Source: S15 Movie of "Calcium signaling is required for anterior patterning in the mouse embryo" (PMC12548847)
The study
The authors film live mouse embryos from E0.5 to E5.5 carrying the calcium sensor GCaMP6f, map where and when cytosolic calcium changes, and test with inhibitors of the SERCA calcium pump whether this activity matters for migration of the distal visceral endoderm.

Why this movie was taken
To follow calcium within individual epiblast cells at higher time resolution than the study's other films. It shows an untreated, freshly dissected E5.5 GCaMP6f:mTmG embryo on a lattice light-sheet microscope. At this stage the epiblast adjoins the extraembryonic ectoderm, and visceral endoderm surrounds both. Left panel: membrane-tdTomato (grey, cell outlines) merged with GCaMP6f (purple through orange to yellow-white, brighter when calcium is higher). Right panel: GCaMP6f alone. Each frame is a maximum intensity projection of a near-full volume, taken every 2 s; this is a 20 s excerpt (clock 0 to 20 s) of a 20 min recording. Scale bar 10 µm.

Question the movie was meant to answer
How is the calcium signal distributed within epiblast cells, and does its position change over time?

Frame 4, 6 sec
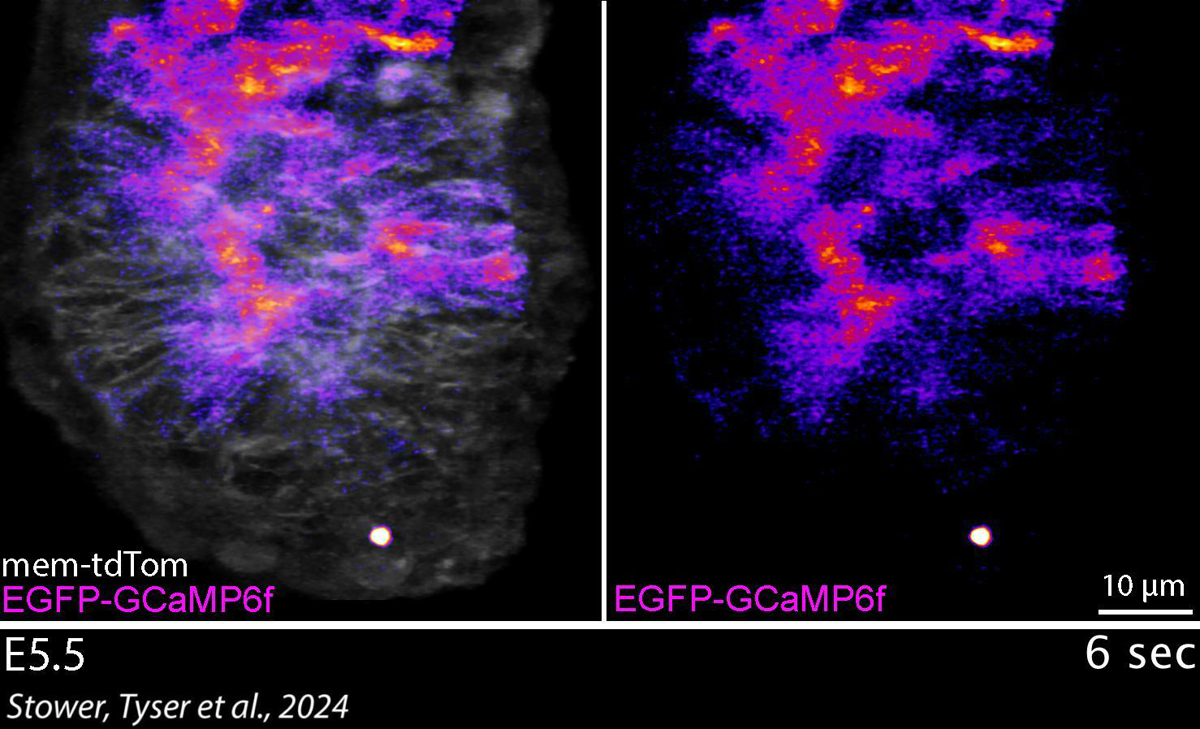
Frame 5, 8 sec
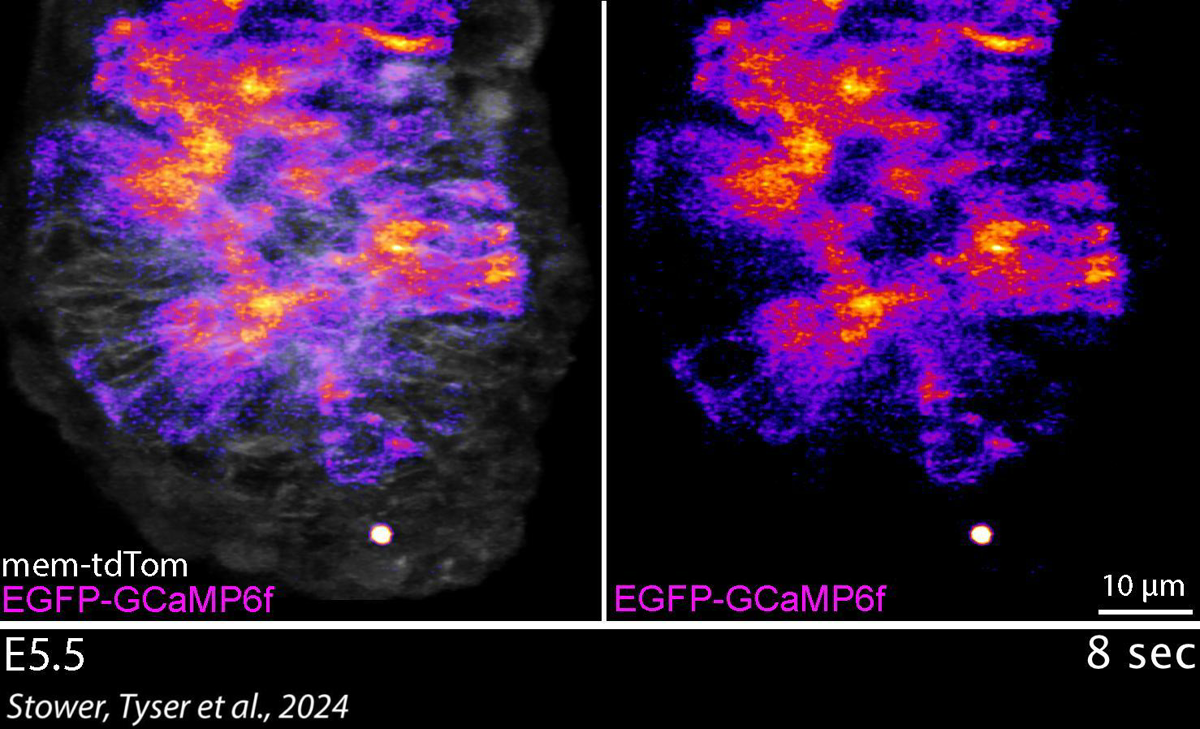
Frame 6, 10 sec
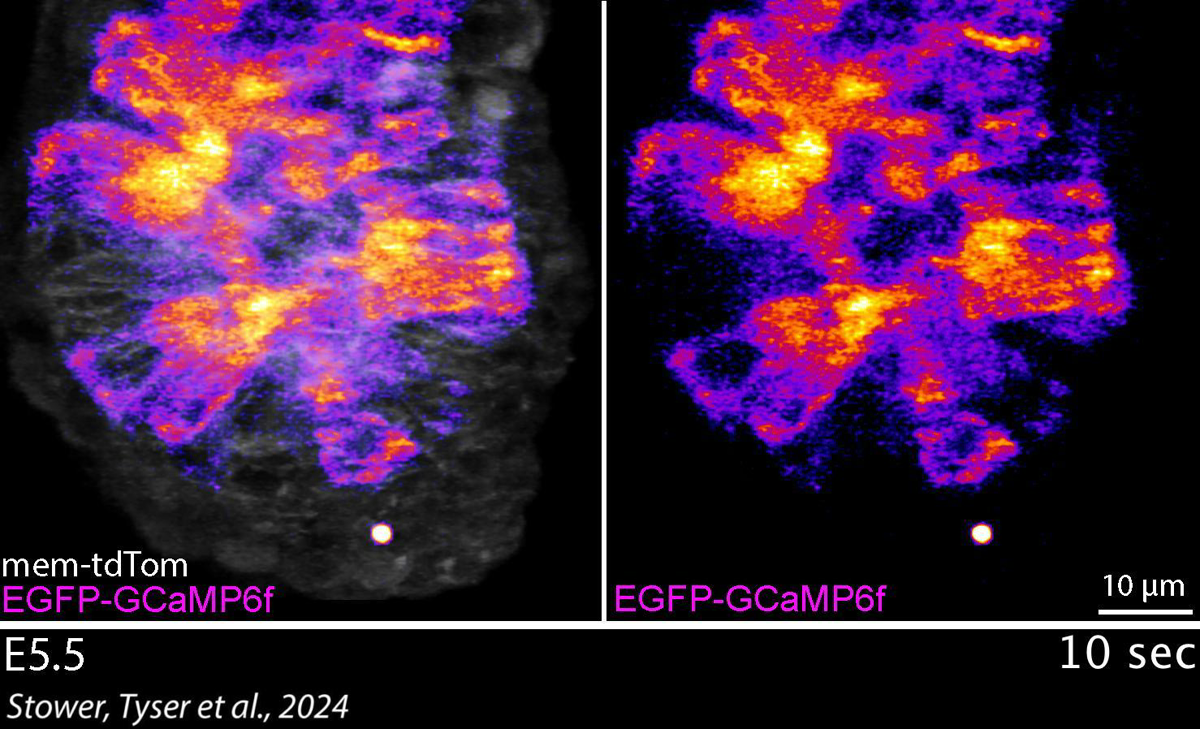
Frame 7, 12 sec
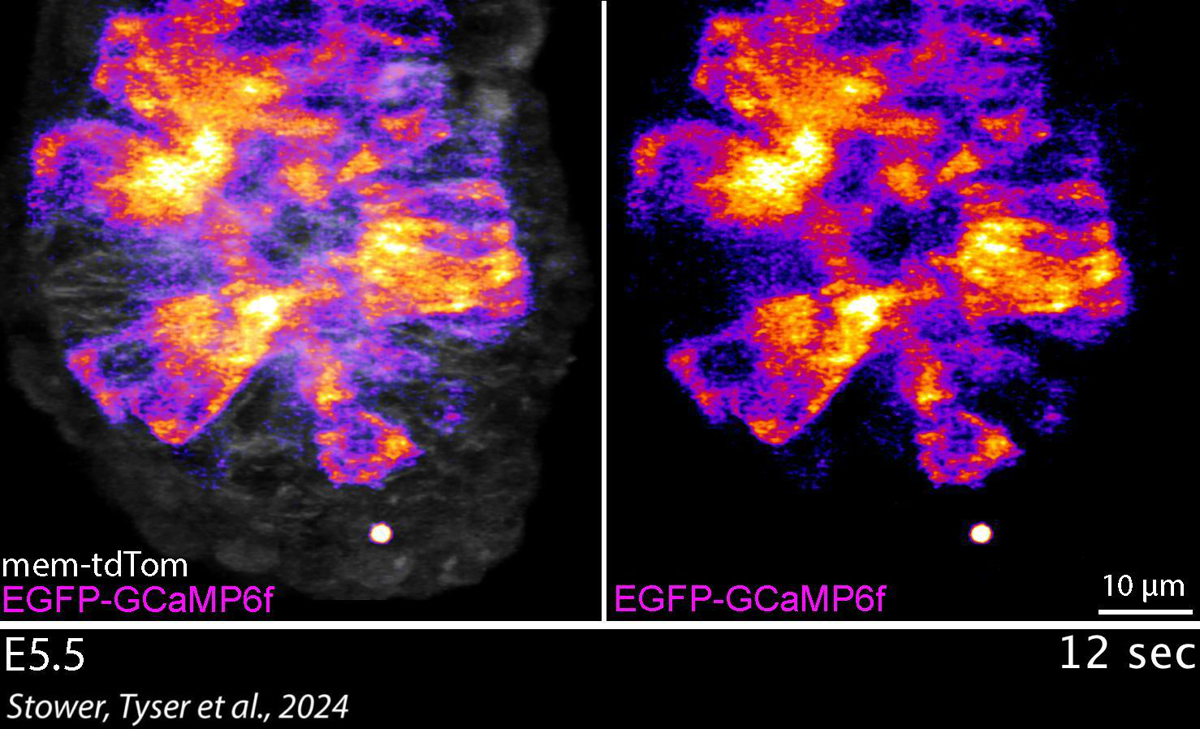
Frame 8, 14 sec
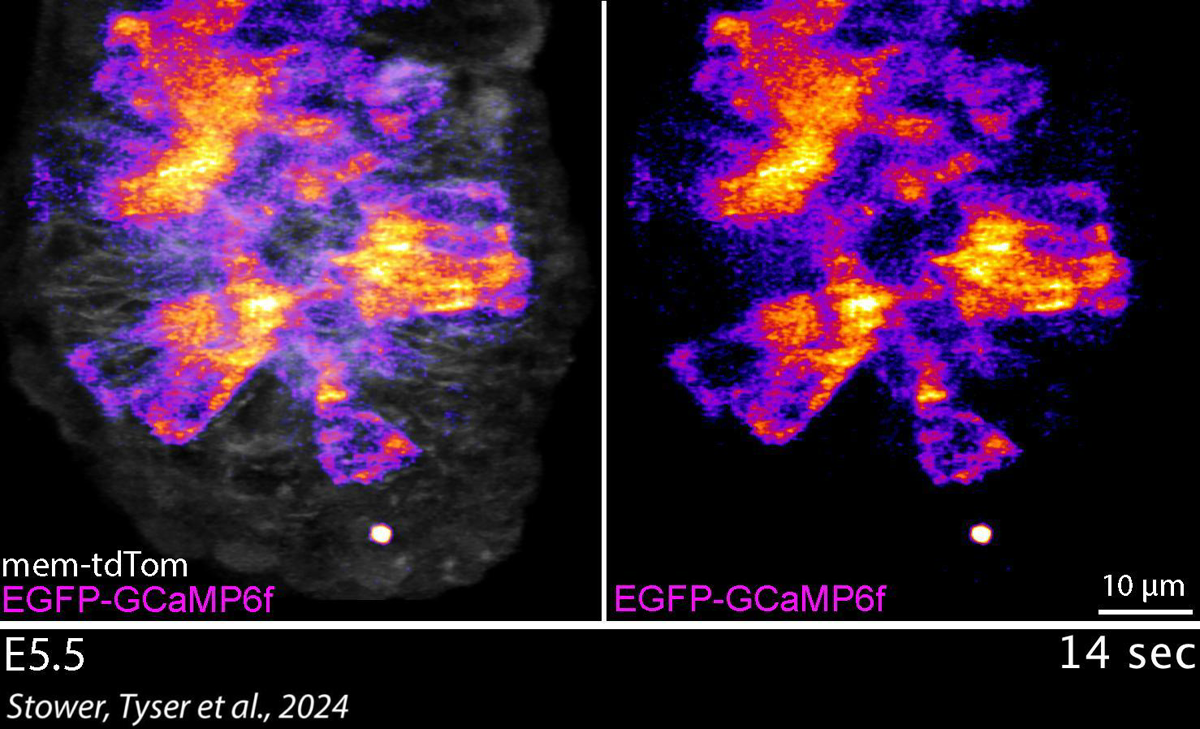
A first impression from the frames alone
Separated groups of epiblast cells join one pulse while cells between them stay quiet. Seen: by 12 s at least four sectors are high together, with dark wedges between them, and all decline at 14-18 s. At least one tdTomato membrane lies on a sharp active-quiet border. Inference: simple cell-to-cell spread should have recruited the intervening cells. A signal in the shared apical space, such as ATP, read only by receptive cells, would fit. So would selective gap-junction coupling, or sister cells still joined by cytokinetic bridges. Cell-cycle state could set receptivity. Mosaic sensor expression, or active cells connected at another depth, could give the same picture.

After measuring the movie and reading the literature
Epiblast calcium pulse skips wedges of cells
In one pulse in one E5.5 mouse embryo, four wedge-shaped groups of epiblast cells light up together while three wedges between them stay dark; whether the bright groups are truly separate, and why the others stay dark, was not tested.

What could not be tested comes first: a 20 s projection cannot show whether active cells form a continuous path in depth, whether quiet cells carry working sensor, whether they are skipped again, or what couples cells. The claim kept is one pulse in one embryo.

At E5.5 the epiblast is a cup of tall cells whose narrow apical ends crowd round a tiny cavity and whose bases fan outward. The first reader saw sectors of this rosette light together with dark wedges between, and argued that simple spread should have lit the wedges too.

The pattern is real. Four of four sectors measured peak at 12 s, at 70-199 on a 0-255 display index; three of three wedges reach only 6-16. Borders are abrupt and follow membranes by eye. A single section in Fig 4C'' also shows a dark wedge. The line is described as ubiquitous, and in another embryo, S13, most of the epiblast fires, but individual quiet cells here were not tested.

"Separated" holds best for the bases. Near the cavity 32 of 36 angular bins are raised at the peak, and three sectors join at a threshold of 81-90; the distal one joins at only 52. Half way round the cavity is about 19 um, 1.2 s at the paper's intracellular speed, so near-simultaneity at 2 s sampling does not exclude spread, if cells pass the signal on quickly.

Evidence against this reading: the distal focus is almost unlinked at frames 4 and 9 (3 and 2), S13 shows separate foci, and the right sector shows no apical lead in movie order.

Elsewhere, separate spots appear in two of three other movies with an epiblast wave (S10, S13), and S10 gaps are lit 5 s later. Large wedges dark to the peak occur in S15 alone, one of four.

Fig 4C labels movie frames 10, 9, 8 as 2, 4, 6 s; Fig 4A likewise runs opposite to S13. Which is reversed is unresolved, so recruitment order should not be read from this file alone.

The paper reports variable extent and sequential spread and pictures this event without discussing skipped cells in the passages read. Partial participation by cells below threshold is known from wing discs. I judge incomplete participation in an ordinary wave likeliest (about 55%), a shared cavity signal about 20%; neither mechanism was tested. Segmented volumes in confirmed time order over several waves would decide.

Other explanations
1. Signal in the shared apical cavity (for example ATP) read by receptive cells, about 20%. For: foci on several sides within 1-2 frames, weak joining of the distal focus (threshold 2-3 at frames 4 and 9), similar fall times. Against: S14 and S10 waves start beside a visceral endoderm cell on the basal side. No perturbation; untested.
2. Selective gap-junction coupling or bridged sister cells, about 12%. For: adjacent cells act as groups. Against: sectors lie on opposite sides of the cavity, so sisterhood alone cannot join them. No lineage or coupling data; untested.
3. Mosaic or weak sensor in the quiet cells, about 5%. Against: line described as ubiquitous; in S13, another embryo of the same cross, the fired footprint fills 80-88% of its hull. Not excluded for individual cells: resting signal is at black level in both active and quiet basal regions.
4. Display or projection, about 8%. It can falsely join apical signals from different depths, and black level can hide weak rises (left wedge rises 2 -> 16). It cannot turn a strongly active cell dark, though the volume is only near-full.

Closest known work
NEAREST OPENED: PMC12548847 (source): same event, variable extent and sequential spread. Left as new: only the remark that 3 wedges stay dark between 4 active sectors in this one pulse, which is visible in Fig 4C.
PMC8601605 (opened in passages): Drosophila wing disc; whether activity stays as spikes, local multicellular transients or tissue waves depends on cells' distance from a firing threshold and on gap junctions. Same kind of partial participation; differs in species, tissue and geometry.
Abstract openings only: PMC5317010 (wing-disc waves and local spikes); PMC6907856 (percolation-like signal spread in biofilm); PMC5640625 (astrocyte waves by gap junctions and ATP); PMC4701926 (ATP-receptor-sensitive evoked waves in embryonic cortex). Searches for epiblast calcium waves found no closer paper.

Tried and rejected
- Ordering sectors by onset: rejected, differences are about one frame and movie direction is uncertain.
- Apical-first as a general statement for all sectors: rejected. In movie order inner parts lead in 3 of 4 sectors (not the right one); in reversed order inner parts clearly lead in 1 of 4 (right) and slightly in 1 (left-distal).
- Arrow of time from tdTomato: uninformative. S15 frames 1-10 are 31.8-32.7, with an unexplained drop to 22.9 in frame 11; S13 is flat. S15 rises slowly and falls fast as filed (5,6,9,17,29,44,50,38,15,6,5), which would look more usual reversed, as in Fig 4C; but S13 as filed already rises faster than it falls, so Fig 4A is the less usual direction there. Unresolved.
- Scale mismatch between figure and movie: not supported, about 67 and 65 um per panel.
- Hull fill S15 0.46-0.63 (all active pixels) versus S13 0.80-0.88 (largest component): illustrative only, different display scales and hull definitions.
- A chance test for synchrony between sectors was not run; one pulse cannot support it.

